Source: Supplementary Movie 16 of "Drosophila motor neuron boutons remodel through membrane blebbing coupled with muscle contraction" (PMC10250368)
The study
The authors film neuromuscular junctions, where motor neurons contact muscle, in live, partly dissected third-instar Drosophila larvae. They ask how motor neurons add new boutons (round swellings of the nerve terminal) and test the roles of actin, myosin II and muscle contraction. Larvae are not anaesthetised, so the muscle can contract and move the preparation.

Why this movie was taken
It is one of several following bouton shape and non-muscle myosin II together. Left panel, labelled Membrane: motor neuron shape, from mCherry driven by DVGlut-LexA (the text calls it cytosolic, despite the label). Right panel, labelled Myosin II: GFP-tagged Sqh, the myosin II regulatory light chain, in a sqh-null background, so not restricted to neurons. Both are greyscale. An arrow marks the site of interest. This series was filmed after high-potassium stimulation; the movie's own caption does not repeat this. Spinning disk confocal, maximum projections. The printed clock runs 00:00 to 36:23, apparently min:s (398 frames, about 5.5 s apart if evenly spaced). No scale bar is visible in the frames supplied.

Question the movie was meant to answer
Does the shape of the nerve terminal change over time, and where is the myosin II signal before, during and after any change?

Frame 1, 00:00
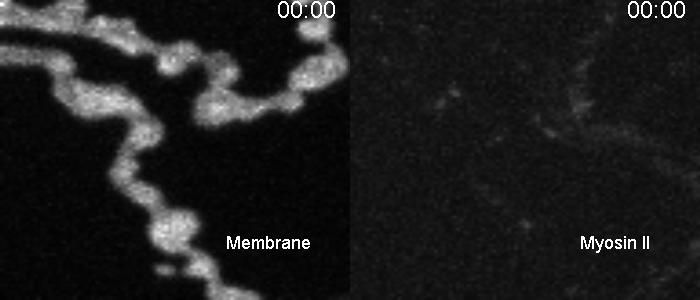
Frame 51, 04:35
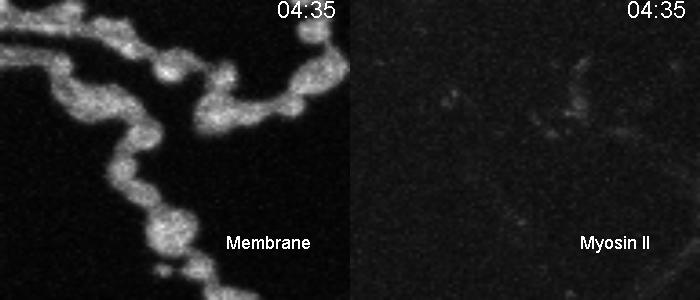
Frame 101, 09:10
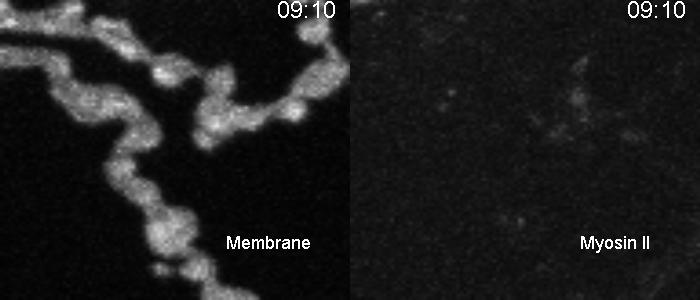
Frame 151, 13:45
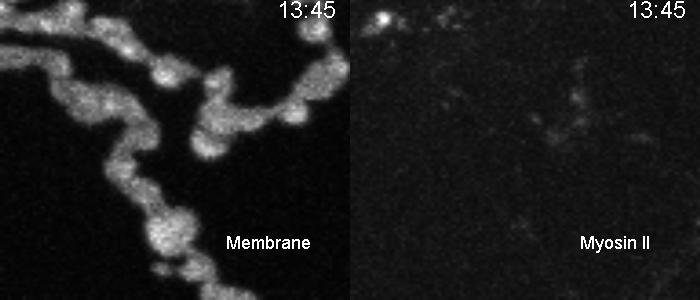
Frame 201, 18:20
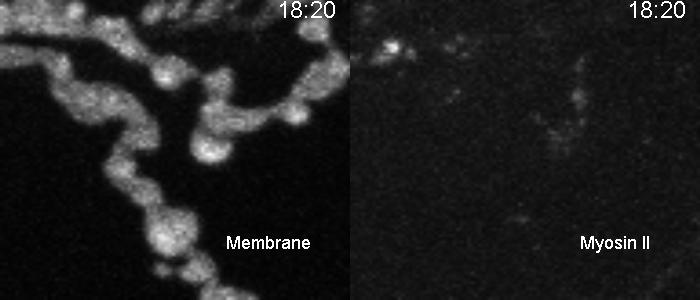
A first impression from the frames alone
A myosin II strand and punctum mark the budding site before the bud exists; the longer strand fades around bud onset while the punctum stays. In the first minutes Sqh-GFP shows a compact punctum at the corner where the lobe later emerges. It also shows a faint, extended strand that runs past this corner and on beyond the terminal, clearest at 00:00 to about 02:00. By about 08:00 to 10:00 only a short remnant of the outlying strand remains, and the neuron has pushed a lobe out at the crossing. The notes followed the punctum but not the strand. Inference: a contractile strand pressing on or anchored to the terminal could set the weak point, and local loss of tension could let membrane advance. The strand extends where there is no mCherry, so muscle or glia is a candidate source. This would make the bud site a meeting point of two cells' actomyosin rather than a purely neuronal choice. The depth step near 03:45 and bleaching are real alternatives for the fading.

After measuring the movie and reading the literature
Myosin strand outside the nerve at budding site
In one filmed fly nerve ending, a spot of the motor protein myosin II and a longer myosin strand lay just outside the nerve where a new swelling later grew, and part of the strand faded around that time, but two other films showed no such strand and nothing here shows that it influenced the growth.

A motor nerve terminal grows a round bud. Did a myosin II strand and spot mark the place first, and did the strand let go as the bud appeared? What the causal idea needs was not available: no cell-specific myosin tag, no tracheal or glial marker, no z-stack and no cutting experiment. The repeat test came out against it: 0 of 2 other buds, in Movies 15 and 17, had a strand where they emerged.

In this one bud, both structures are real. A forked line of Sqh-GFP leaves the corner of the bouton and crosses an area with no neuronal mCherry, 12-24 grey levels above background against a noise floor of about 1. A compact spot at the corner starts 5-8 pixels outside visible mCherry and stays nearly still while the bud grows past it, ending at the neck. This is not general: in Movie 15 the base spot lies inside the neuron. Channel alignment checked well in one region and poorly in another.

The fading is real but uneven. Strand beside the corner drops from about 19 to 8 grey levels by frames 37-40. The far part dims only after about frame 41, and a blob between them never fades. Uniform bleaching fails. The bud edge creeps out early, falls back at frames 37-40 and advances steadily from about frame 41. So the nearby fading does come before lasting growth, as the reader suggested, although it overlaps the early creep. For the later fading, a separate off-neuron band dims over the same period, the tissue deforms and the far strand steps down at frame 42. Movement or tilt explains this best. It explains the early gap less well, because the neurites stay in focus.

About a tenth of the outline lies within 10 pixels of a myosin peak, so one event chosen afterwards is weak evidence that myosin predicts the site.

The source paper already reports base spots before budding, in 35% of boutons, and suggests that they make a weak spot. It shows myosin along trachea in this genotype, the simplest identity for the strand. Its Supplementary Fig. 17 shows faint off-neuron signal here without comment. Work on glia and trachea at this junction does not address myosin strands.

What is left is one example of an off-neuron myosin strand at a bud site. Its source, its fading and any role remain untested.

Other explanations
1. Local release of a tense strand lets the bud out (0.15). For: the gap next to the corner is below half before the lasting advance, and loss then spreads outward. Against: 0 of 2 other buds had a strand; the edge moved in frames 9-32 while the gap was still fading; tension not measured.
2. Uniform photobleaching (0.05). Against: blob and main punctum hold near 1.0 while neighbouring strand falls to about 0.1. Faster bleaching of one pool is not excluded.
3. Glial source (0.2). For: glia send thin processes across branches and into bouton-free muscle (PMC2724735). No glial marker here.
4. Muscle source (0.1). For: myosin is abundant in muscle. Against: forked, narrow, curved shape.
5. Corner punctum is neuronal after all (0.5). For: later it sits at the neck; in Movie 15 the punctum is inside mCherry; a dim projection could be missed. Against: it starts 5-8 px outside, in line with an off-neuron streak at x188,y118.
6. Chance overlap. 10-12% of the outline lies within 10 px of a Sqh peak; one event chosen afterwards is weak evidence.

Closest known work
Nearest: PMC10250368 (opened), the source: base punctum before budding, weak-spot idea and tracheal myosin are all there. Left as new: one example of an off-neuron myosin strand at a bud site, its uneven fading, and a punctum that starts outside visible mCherry.
- PMC2724735 (opened): glial processes contact boutons and cross branches; no myosin or bud-site prediction.
- PMC3362601 (opened): glia at the junction, fine trachea over muscle, possible glia-trachea link; no myosin.
- PMC6695205 (opened): tracheal defects alter boutons through hypoxia and glial Wg; chemical, not mechanical.
- PMC2853426 (opened): myosin II at the junction is presynaptic and moves vesicles; no budding.
- PMC6709223 (opened): rapid bouton growth; no myosin in the passages read.

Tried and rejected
Uniform bleaching as the whole cause. My own earlier argument that creeping of the edge in frames 9-24 rules out fade-before-bud: withdrawn, because the edge falls back at frames 37-40. Field-wide focus loss: not seen in mCherry level or sharpness. Upper-left flicker as a depth test: mid strand unchanged (6.76, 6.80), distal lower (1.32, 1.82), corner punctum higher (18.2, 16.5), so mixed. Lower-branch ridge tracking: contaminated. Arrow-marked frames 53-73: excluded from strand values. Myosin after about frame 299: not compared, because background doubles from 19.6 to 39.4. Movie 15 punctum brightness in frames 1-19: arrow nearby; position agrees in arrow-free frames 27 and 31.

